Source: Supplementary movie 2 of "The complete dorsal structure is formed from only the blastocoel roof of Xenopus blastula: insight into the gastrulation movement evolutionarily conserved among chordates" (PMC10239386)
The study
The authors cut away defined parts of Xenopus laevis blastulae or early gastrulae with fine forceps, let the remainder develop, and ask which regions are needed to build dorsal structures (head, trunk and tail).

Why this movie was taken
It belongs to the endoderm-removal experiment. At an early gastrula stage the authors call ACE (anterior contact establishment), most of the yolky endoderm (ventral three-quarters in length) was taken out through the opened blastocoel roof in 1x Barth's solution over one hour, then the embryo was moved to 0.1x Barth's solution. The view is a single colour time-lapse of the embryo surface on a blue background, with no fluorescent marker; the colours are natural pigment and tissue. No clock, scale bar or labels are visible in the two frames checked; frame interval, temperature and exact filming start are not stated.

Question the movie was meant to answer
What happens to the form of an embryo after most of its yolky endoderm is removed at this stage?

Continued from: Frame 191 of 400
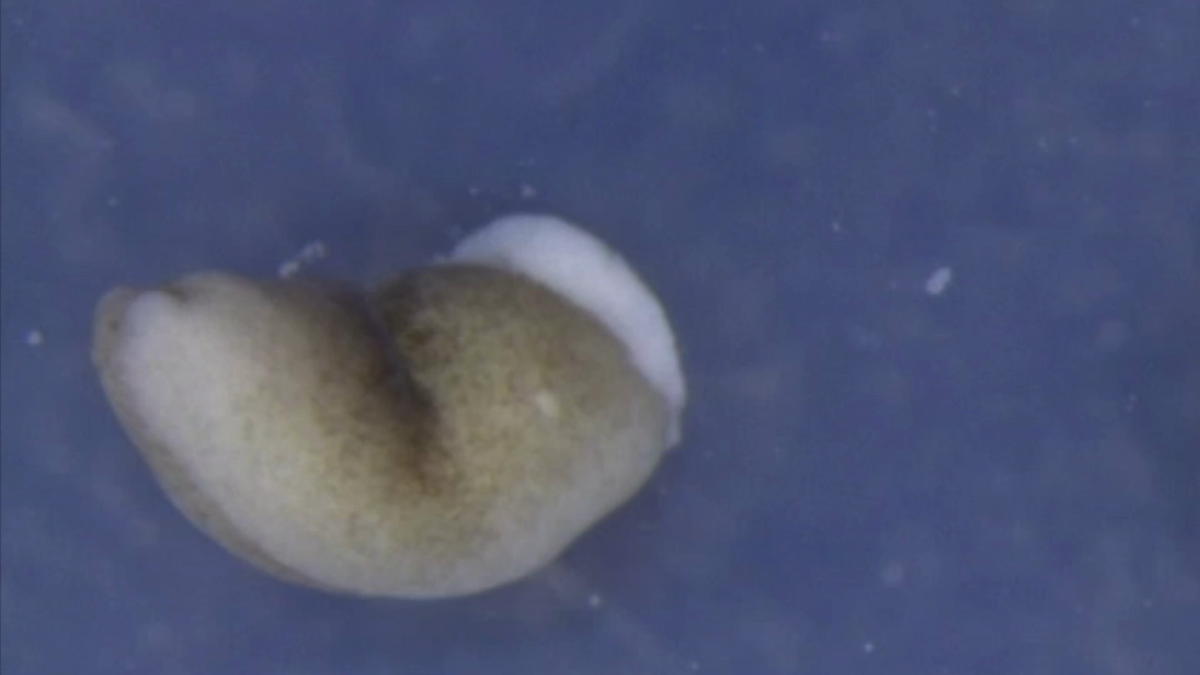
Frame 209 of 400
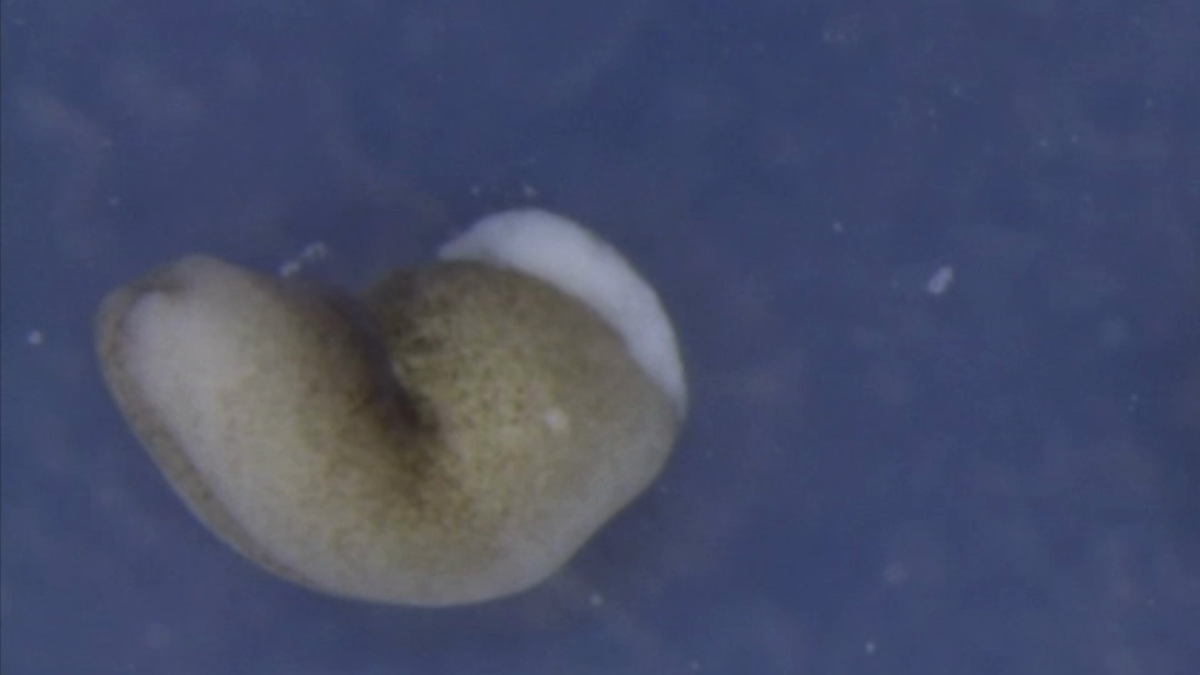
The embryo bends more tightly at the ectodermal crease without lengthening: its two ends stay nearly fixed while the blastopore-side arm rises and rounds toward the cleft side. The notch in the embryo's edge deepens gradually, and the arm's near wall forms a sharper lip beside the crease. The pale flank spot and the specks around the crease keep drifting toward the convex flank about as fast as before, so rolling continues. The crease's darkest inner end no longer follows them, so the ectoderm moves past the deepest part of the fold. Rolling alone explains this poorly, and it suggests a bend in the wall rather than a fixed pigmented mark. Axial tissue probably still pushes or bends a wall with little yolk behind it, though contraction along the crease could contribute.

The convex flank also develops a slight hollow near the far lobe, which makes the body look more clearly two-parted; this could be wall buckling and does not by itself mark head from trunk. At the tip, the notch between cap and knob becomes a shallower, pigmented line. That could be blastopore lips drawing together, but turning could also hide it. The whitish tissue remains uncovered.

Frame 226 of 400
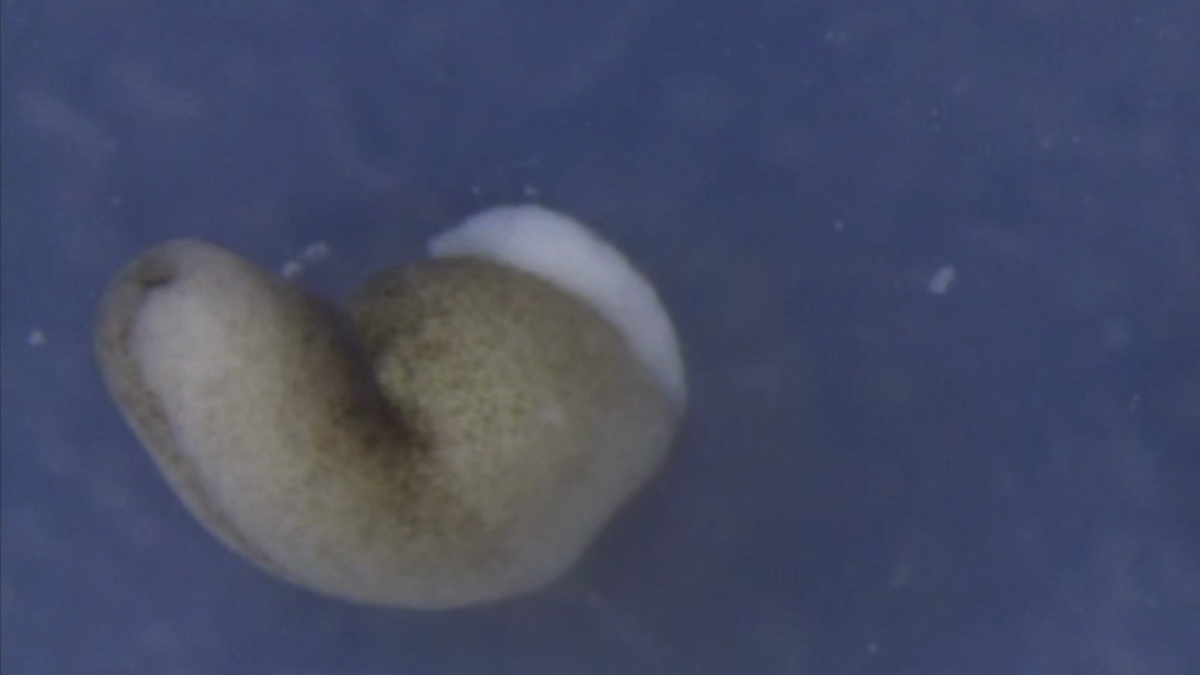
The blastopore-side arm keeps extending and bending slowly, and its tip tissue rises around a small pigmented pit. The tip advances by a few percent of body length while the far end stays put, so convergent extension probably continues, though slight rolling contributes. The line between cap and knob darkens steadily into this pit, now surrounded by a smooth rim. It is probably the residual blastopore or its closed slit, with pigment held in constricted lip cells; an open canal is not resolved. This weakens the idea that the notch was simply disappearing.

A pigmented strip runs from the tip along the arm's convex edge, set off from the pale flank. It may be neural tissue bordered by one fold, making the convex side dorsal, but no second fold is visible.

The ectodermal walls crowd closer at the crease, consistent with continued buckling. The pale flank spot fades abruptly as that area becomes hazy, so its loss says nothing about the cells. The whitish tissue remains uncovered.

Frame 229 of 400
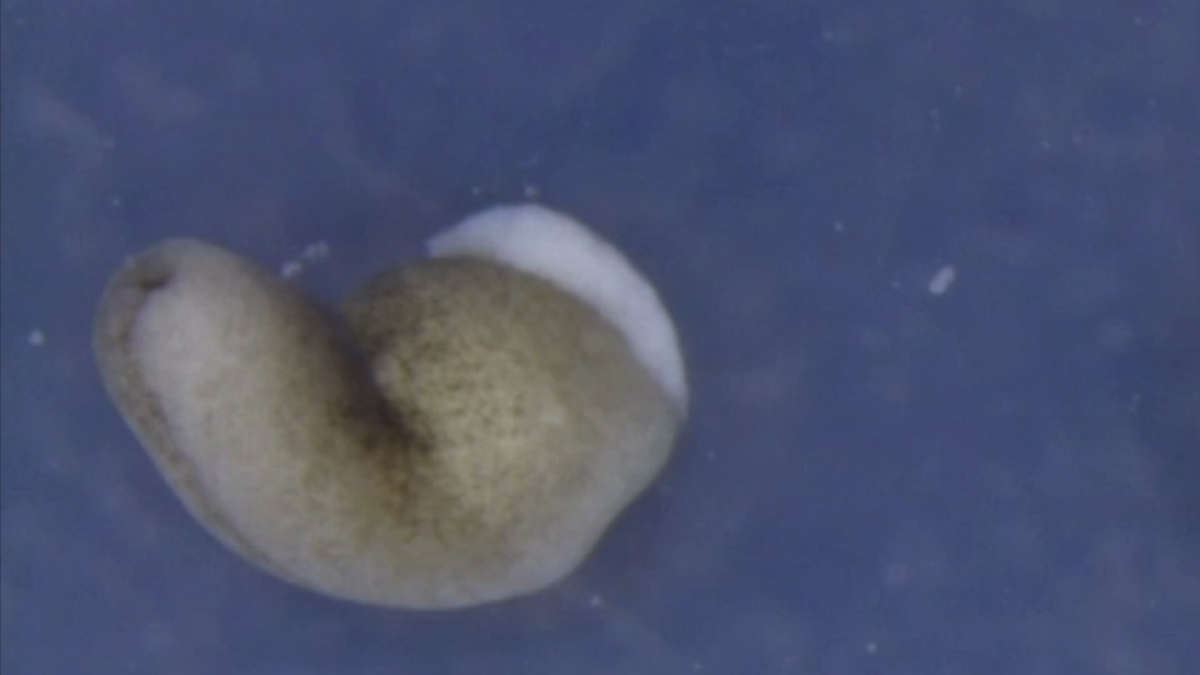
The embryo essentially holds its bent form over this very short interval. The blastopore-side tip shifts outward only marginally, in line with the slow extension already under way, and the arm's curvature and the crease stay the same. The hollow in the convex flank beside the far lobe looks slightly more indented, which would fit a thin wall gradually buckling where little yolk supports it. The haze over that end clears at the same time and sharpens the edge, however, so the gain is uncertain.

The clearing also brings the pale flank spot partly back into view, which supports the reading that its cells were never lost. Ectodermal pigment appears more finely speckled on the far lobe for the same reason, not because its cells have changed.

The pigmented pit, probably the residual blastopore or its slit, keeps its size and smooth rim with no canal resolved. The strip along the convex edge still has no visible second fold, so its neural identity remains a guess. Ectoderm has not advanced over the whitish tissue.

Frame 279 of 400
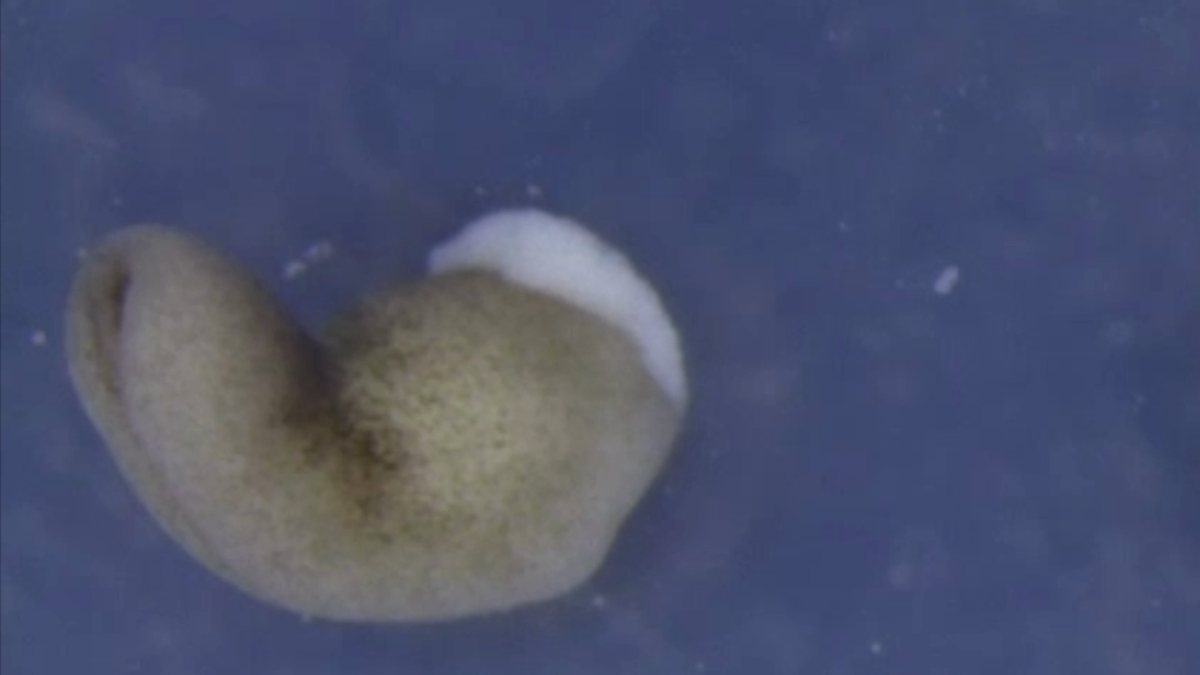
The tissue at the blastopore-side tip is probably starting to roll up as neural folds, because the small pigmented pit lengthens into a narrow groove. The pit first lies across the tip, then opens along the arm. Its flank-side margin straightens into a raised lip, faced by a second, outer rim, and the space between them narrows. This supplies the paired edges I could not see before, near the tip at least, and strengthens the view that the convex strip is neural and dorsal. A slit blastopore stretched along the axis remains possible, and may be continuous with the groove; no canal or fusion is resolved.

The tip advances by about five percent of body length while the far end stays fixed, consistent with continuing convergent extension. The crease's dark inner end and neighbouring speckled ectoderm shift toward the arm, so slight rolling or bending contributes. The crease looks broader and less sharp, without clear deepening. The whitish tissue remains uncovered; the retreating pigmented edge exposes slightly more, perhaps through tilt.

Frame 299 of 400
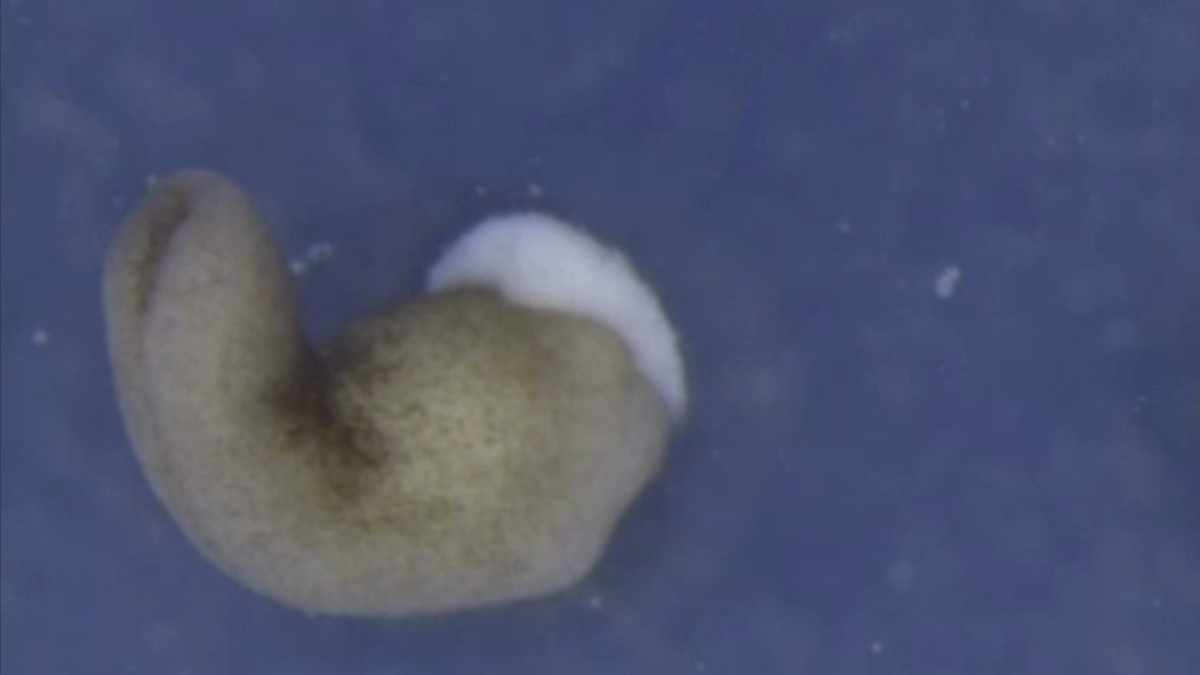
The blastopore-side arm swings up toward the cleft side, with little measurable new lengthening. Its convex edge keeps nearly the same length while the embryo's overall span shrinks by about a twentieth, so the arm is mainly changing its bend. Most of the swing comes in the first half, then slows. The far lobe and dish particles stay put, so the whole embryo is not turning. The arm itself rolls during the rapid phase, since the groove moves from its edge onto the visible face. A curved arm that outgrows its base may tip over in this way; convergent extension on the neural side probably set up the curvature earlier, but its progress cannot be read from this swing.

The roll exposes a pigmented floor between two rims, which then draw closer together over the slower phase. This favours neural folds narrowing a groove over a simple blastopore slit, though continued turning could narrow it too, and no fusion is resolved.

The crease holds its position, its walls pressed together by the bend. At the far end the ectodermal margin becomes stepped and uncovers slightly more whitish tissue, with no sign of sealing.

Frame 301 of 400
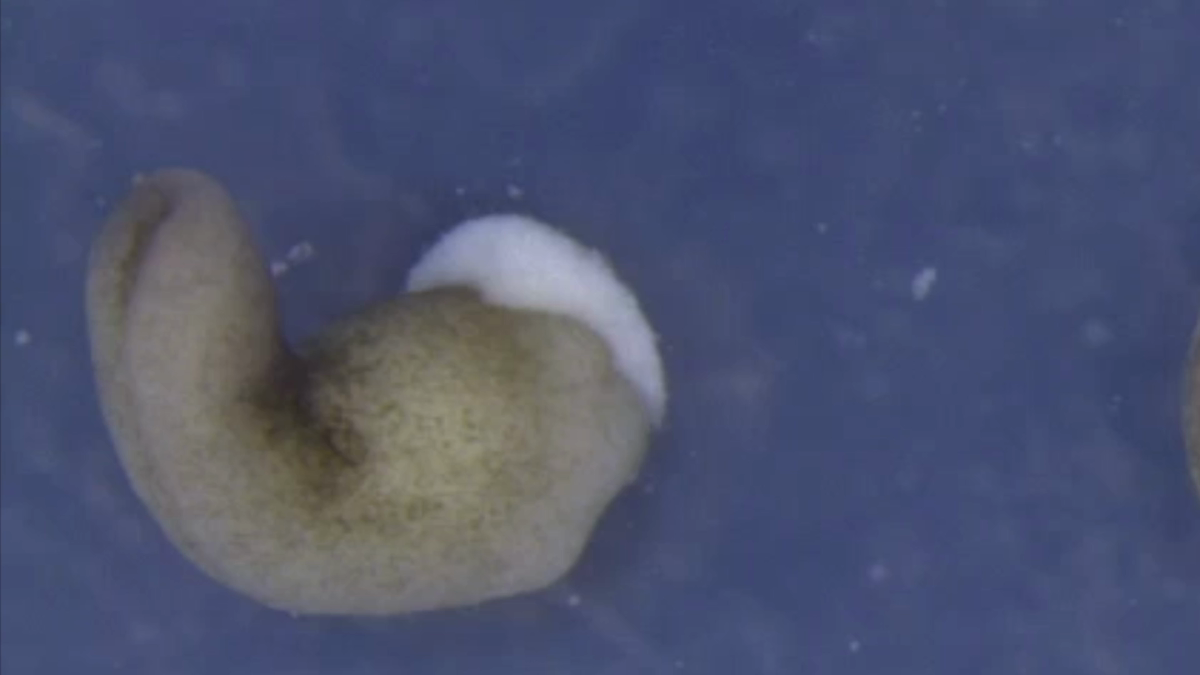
The embryo holds its form over this very short interval, with no extension, bending or neural fold movement that can be resolved. The arm and the groove at its tip, the crease, the far lobe and the whitish tissue all shift together, in a single step and by about as much as the particles on the dish. The field was moved or reframed, so this is neither swimming nor another passive tipping of the body.

The ectodermal speckling and the crease look slightly crisper after the step, which fits a small change in focus rather than pigment concentrating in contracting cells. The groove's two rims keep their spacing, with no fusion resolved, so its closure is slow on this timescale. Ectoderm has not advanced over the whitish tissue.

A curved, pigmented edge now enters at the far side of the field. It is probably a neighbouring embryo brought into view by the shift, but too little shows to tell whether it is a control or another operated one.

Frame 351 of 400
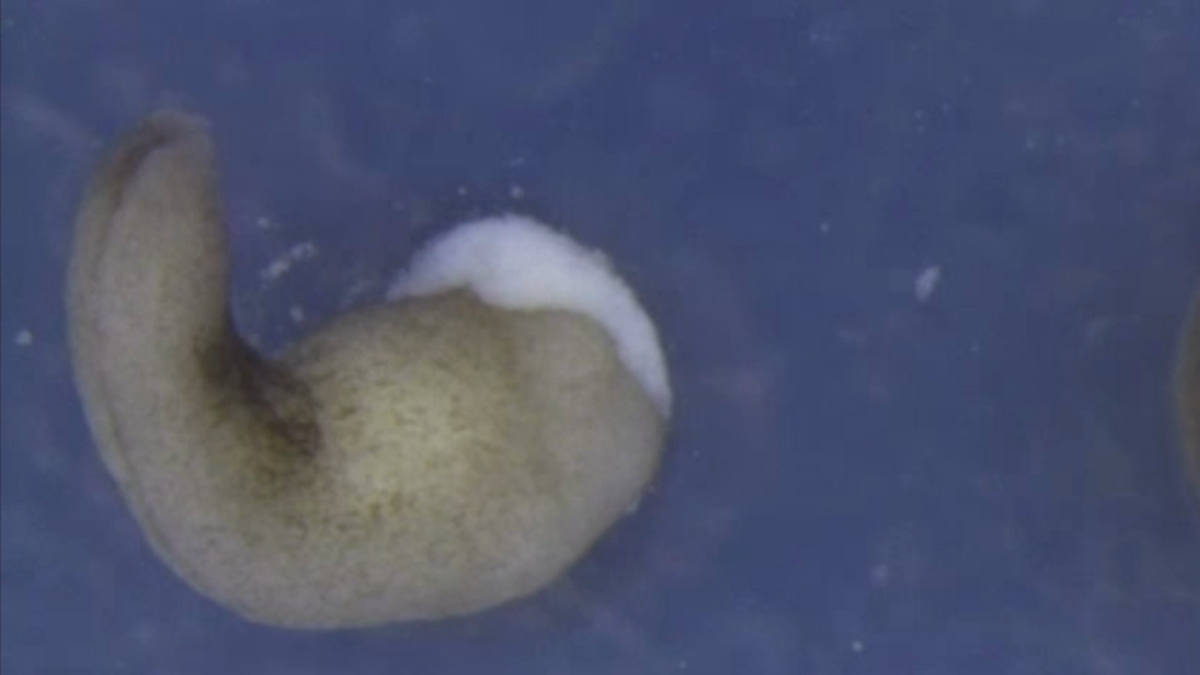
The blastopore-side arm extends and slims, and its tip tapers into what is probably an early posterior trunk and tail region. The distance from the convex base to the tip grows by about a seventh, slowly at first and then faster, while the arm narrows by roughly as much; dish particles stay put. Lengthening with narrowing is what convergent extension of axial mesoderm and neural tissue should produce. Turning into profile adds to the slimming, as the groove moves toward the arm's edge.

The arm also straightens, opening its angle with the dark lobe. The crease walls, pressed together before, part into a wider bay, although its pigmented floor remains. This weakens buckling as a steadily deepening process and suggests that the fold yields as the axis stiffens, perhaps through the notochord. The flank hollow rounds out.

The groove narrows to a thin line, consistent with neural folds approaching, though the turn could do this too, and fusion is unresolved. The whitish tissue remains uncovered, with loose specks nearby, perhaps shed cells.

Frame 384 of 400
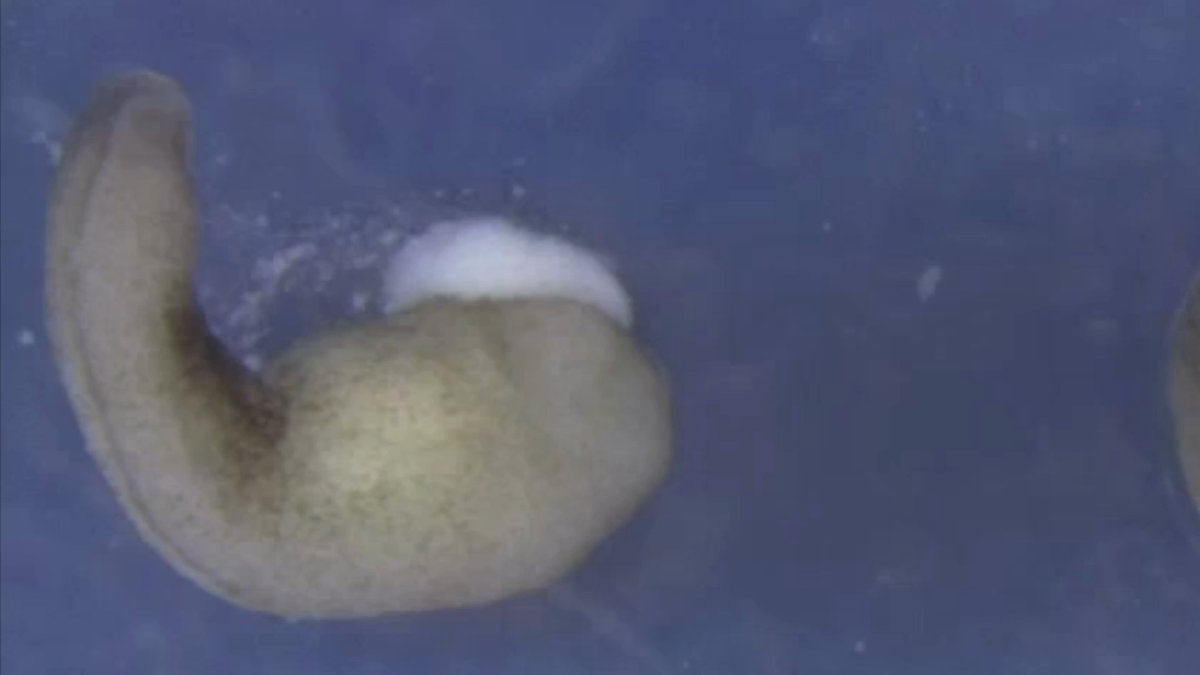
The posterior arm keeps extending and straightening, and then makes the first quick out-and-back swing seen so far. The tip moves out steadily by about a tenth of the arm's length as the arm slims, consistent with continuing convergent extension. Late in the interval most of the arm jumps away from the far lobe, by several times its usual shift between views, and is back by the next one. The far lobe and dish particles hardly move. A body slowly straightening or tipping would not return like this, so an early muscle twitch is the likeliest cause; a brief disturbance of the arm cannot be excluded. If it is a twitch, contractile muscle has formed despite the yolk loss.

The bay beside the crease opens further. A fine line follows much of the convex edge, probably the dorsal midline or a neural fold margin; neural tube closure is unresolved.

The whitish mass changes most around the time of the swing: its outer end withdraws from the far flank and the ectodermal margin beneath it becomes smoother. Ectoderm may be drawing over it, although tilt or cell loss could also reduce it. Specks and transient clumps accumulate between mass and arm, favouring exposed, poorly cohesive deep cells over an intact inner wall or fluid-filled bulge. The opening is not visibly sealed, and no head structure is identifiable.

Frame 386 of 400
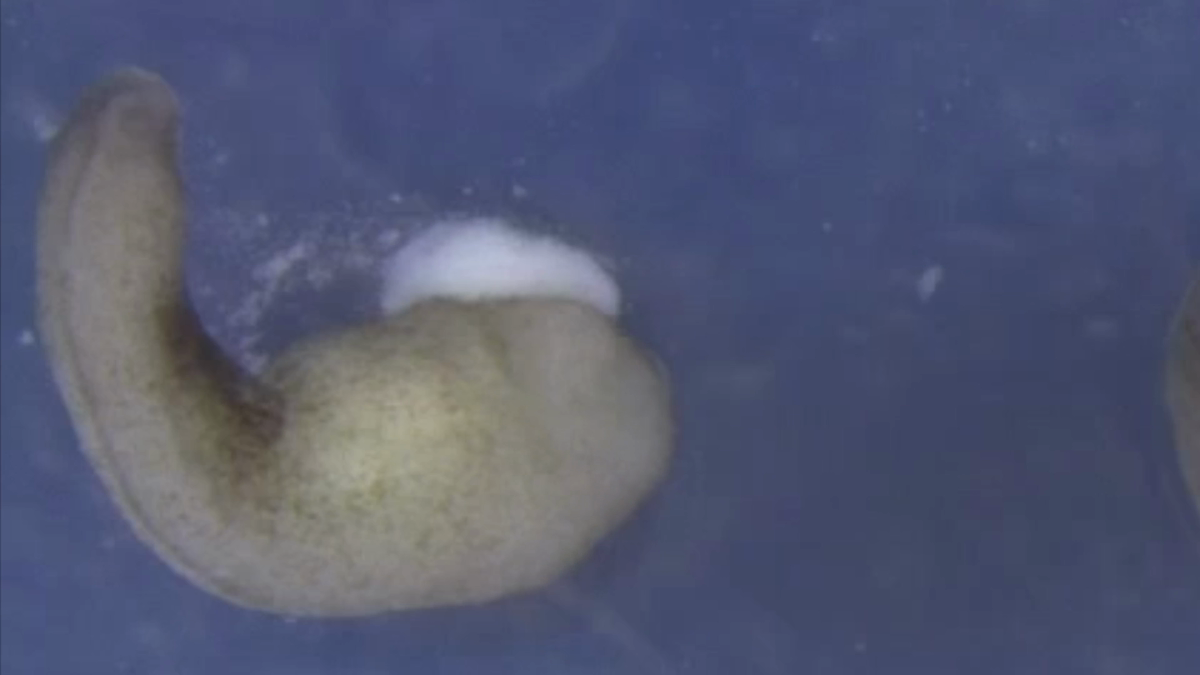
The posterior arm swings slightly outward, away from the far lobe, but no new structure forms in this very short interval. The tip and upper arm move together by less than a tenth of the arm's length, while its base, the far lobe and the dish particles stay almost still. Arm width does not visibly change, so this is mainly bending about the pigmented crease rather than measurable convergent extension. The swing is quicker than the usual drift, in the same direction as the recent out-and-back swing but smaller, and no return falls within the interval. It could be another muscle twitch caught part-way, or a stiffening axis slipping free of some resistance; one shift cannot separate them.

The whitish mass withdraws a little further from the far flank, as before. Tilt, cell loss or ectodermal covering could each explain this, and the opening is still not visibly sealed. The fine line along the convex edge persists, with neural tube closure unresolved.

